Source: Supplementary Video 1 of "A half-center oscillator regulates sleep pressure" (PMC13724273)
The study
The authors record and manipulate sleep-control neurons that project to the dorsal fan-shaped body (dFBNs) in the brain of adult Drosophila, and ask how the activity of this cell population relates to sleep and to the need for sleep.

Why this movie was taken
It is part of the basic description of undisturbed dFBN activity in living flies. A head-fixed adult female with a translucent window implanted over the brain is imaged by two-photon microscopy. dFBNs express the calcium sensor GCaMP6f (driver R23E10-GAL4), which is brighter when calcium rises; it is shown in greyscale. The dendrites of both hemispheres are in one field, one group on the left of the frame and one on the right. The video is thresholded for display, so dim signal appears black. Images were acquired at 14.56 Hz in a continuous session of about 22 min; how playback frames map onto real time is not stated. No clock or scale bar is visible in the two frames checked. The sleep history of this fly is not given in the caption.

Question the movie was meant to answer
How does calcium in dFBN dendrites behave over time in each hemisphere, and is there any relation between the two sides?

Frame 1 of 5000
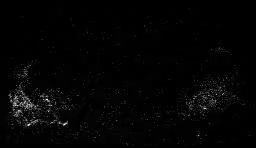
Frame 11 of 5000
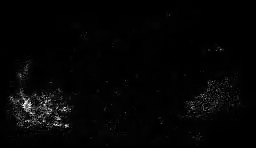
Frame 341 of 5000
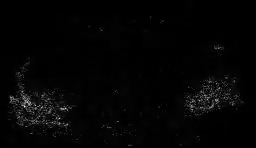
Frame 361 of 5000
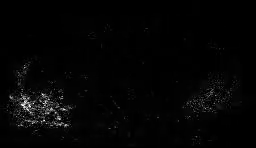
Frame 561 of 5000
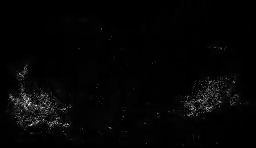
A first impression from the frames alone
Opposition between hemispheres appears to be carried by only part of the left population. Frames and the earlier measurements: left inner branches and right arbor were raised together in fewer sampled frames (13) than chance predicts (about 29), while left stalk and outer edge showed no such relation. The right is moderately active during route bursts at 2709 and 4921, and unchanged during the edge bursts at 3493 and 3565. Inference: cross-hemisphere inhibition or biased input may reach some dFBNs and spare others, so the population could contain a coupled group and a free-running one. A whole-arbor average would then understate the coupling.

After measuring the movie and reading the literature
Inner branches oppose the other brain side most
In the one fly filmed, inner (midline-facing) dendrites of the sleep-control neurons on the left tend to be bright when the right side is not, whereas outer-edge dendrites show no such opposition over the movie as a whole.

What cannot be tested comes first: this is one fly, in a thresholded, compressed movie sampled every ninth frame. No other movie shows both hemispheres, and the paper's figure images could not be opened. Cause and cell identity are therefore untested.

Within this fly the regional difference is real. The left inner branches are opposed to the right arbor (r=-0.22); the outer edge is not (+0.04). Both are high together in 5 frames for inner branches where 22 are expected, against 22 of 22 for the edge. I had seen the correlation map before drawing these regions, so I ran a fairer test: left pixels were grouped by left activity alone in one half of the movie and compared with the right in the other half. The inner group was opposed both ways (-0.21, -0.18), the outer group neither way (-0.07, +0.05). The null at the edge is informative: coupling of inner strength would have been detected in 99% of shifted trials. At single events, the right was below its median at 28 of 42 inner peaks but 9 of 18 edge peaks. The right arbor shows a similar gradient, strong medially (-0.26) and weak laterally (-0.07).

Several measurements narrow the claim. The gradient is smooth, without a step. The lateral right is still weakly opposed to left inner branches (CI -0.18 to -0.01). Core peaks alone show no significant right dip (18 of 34). One stalk strand is weakly opposed, contrary to the first reader. Most important, inner is more opposed than edge in 9 of 10 tenths, but the edge is positive early and negative in the last two (-0.31, -0.13). A permanently free-running group is thus not established; unequal coupling is.

In-plane motion and blockiness do not explain it, and isolated spots do not dip with left brightness. One sharpness covariate abolished the opposition, but it contains brightness in its denominator. Axial motion remains untested.

The source paper reports antiphase between hemispheres, direct inhibition among dFBNs, and a subset with exceptionally strong contralateral links, tentatively equated with slow-rhythm cells, of which there are 0-2 per hemisphere. So the coupled-subset idea is anticipated there. What remains is the spatial inequality within the dendritic field, which I did not find in text, legends or tables, though the unseen Fig. 2b may show it. Averaging dilutes the correlation only modestly (-0.17 v -0.22). Pixelwise correlation in raw bilateral recordings from many flies would settle it.

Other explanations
1. Graded weights with no uncoupled class: supported by graded x-profiles and late negative edge values; against, whole-movie edge CI -0.035 to +0.106. About 45% (the graded form of the best explanation).
2. Codec or display artefact: against, isolated spots do not follow left inner (-0.03 to 0.05... all |r| at most 0.05) and slope per unit brightness differs, inner -0.22 (CI -0.31 to -0.15), outer +0.11 (CI -0.12 to 0.33); controlling blockiness and background leaves inner -0.227, edge +0.037. For: mild 8-pixel blockiness, blocky right clusters, and a sharpness covariate that removed the negative values (inner +0.055), though it has mean brightness in its denominator. About 7%.
3. Motion: partial r -0.211 inner, +0.015 edge. In-plane only; axial movement cannot be tested. About 5%.
4. Shared lateralised input instead of mutual inhibition: not testable here; about 15% as the cause.
5. Outer edge is from non-dFBN cells or a different depth: not testable; about 5%.

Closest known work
PMC13724273 (opened), nearest: same movie; hemispheric antiphase, mutual inhibition, rhythmic subset with presumed strong contralateral links. Left as new: only the spatial inequality of the opposition within the dendritic field, in one fly. PMC12135941 (opened at passages): three transmitter groups in the dFB and an interconnected network; no side-to-side dendritic calcium in those passages. PMC5779612, PMC6363385 (search openings only, not opened).

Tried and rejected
- Slow rhythm specific to the edge: no spectral peak beats AR(1) noise in any region.
- NMF pairs: strongest (0.59, -0.49) involve diffuse components resembling shared noise; not used.
- Background-conditioned r of -0.37 for inner (edge -0.048): the strip includes a faint arc, possibly axons, correlated with both sides; discarded.
- Sharpness covariate: confounded by brightness; replaced by blockiness proxies.
- Edge leading right (+0.13 at one step): picked from seven lags; not claimed.
- A change of edge coupling with time: seen after the fact with about 55 samples per tenth; not claimed.
- My earlier remarks that regions were drawn purely by anatomy and that the right-side gradient was unexpected are withdrawn; a check had already shown the map.

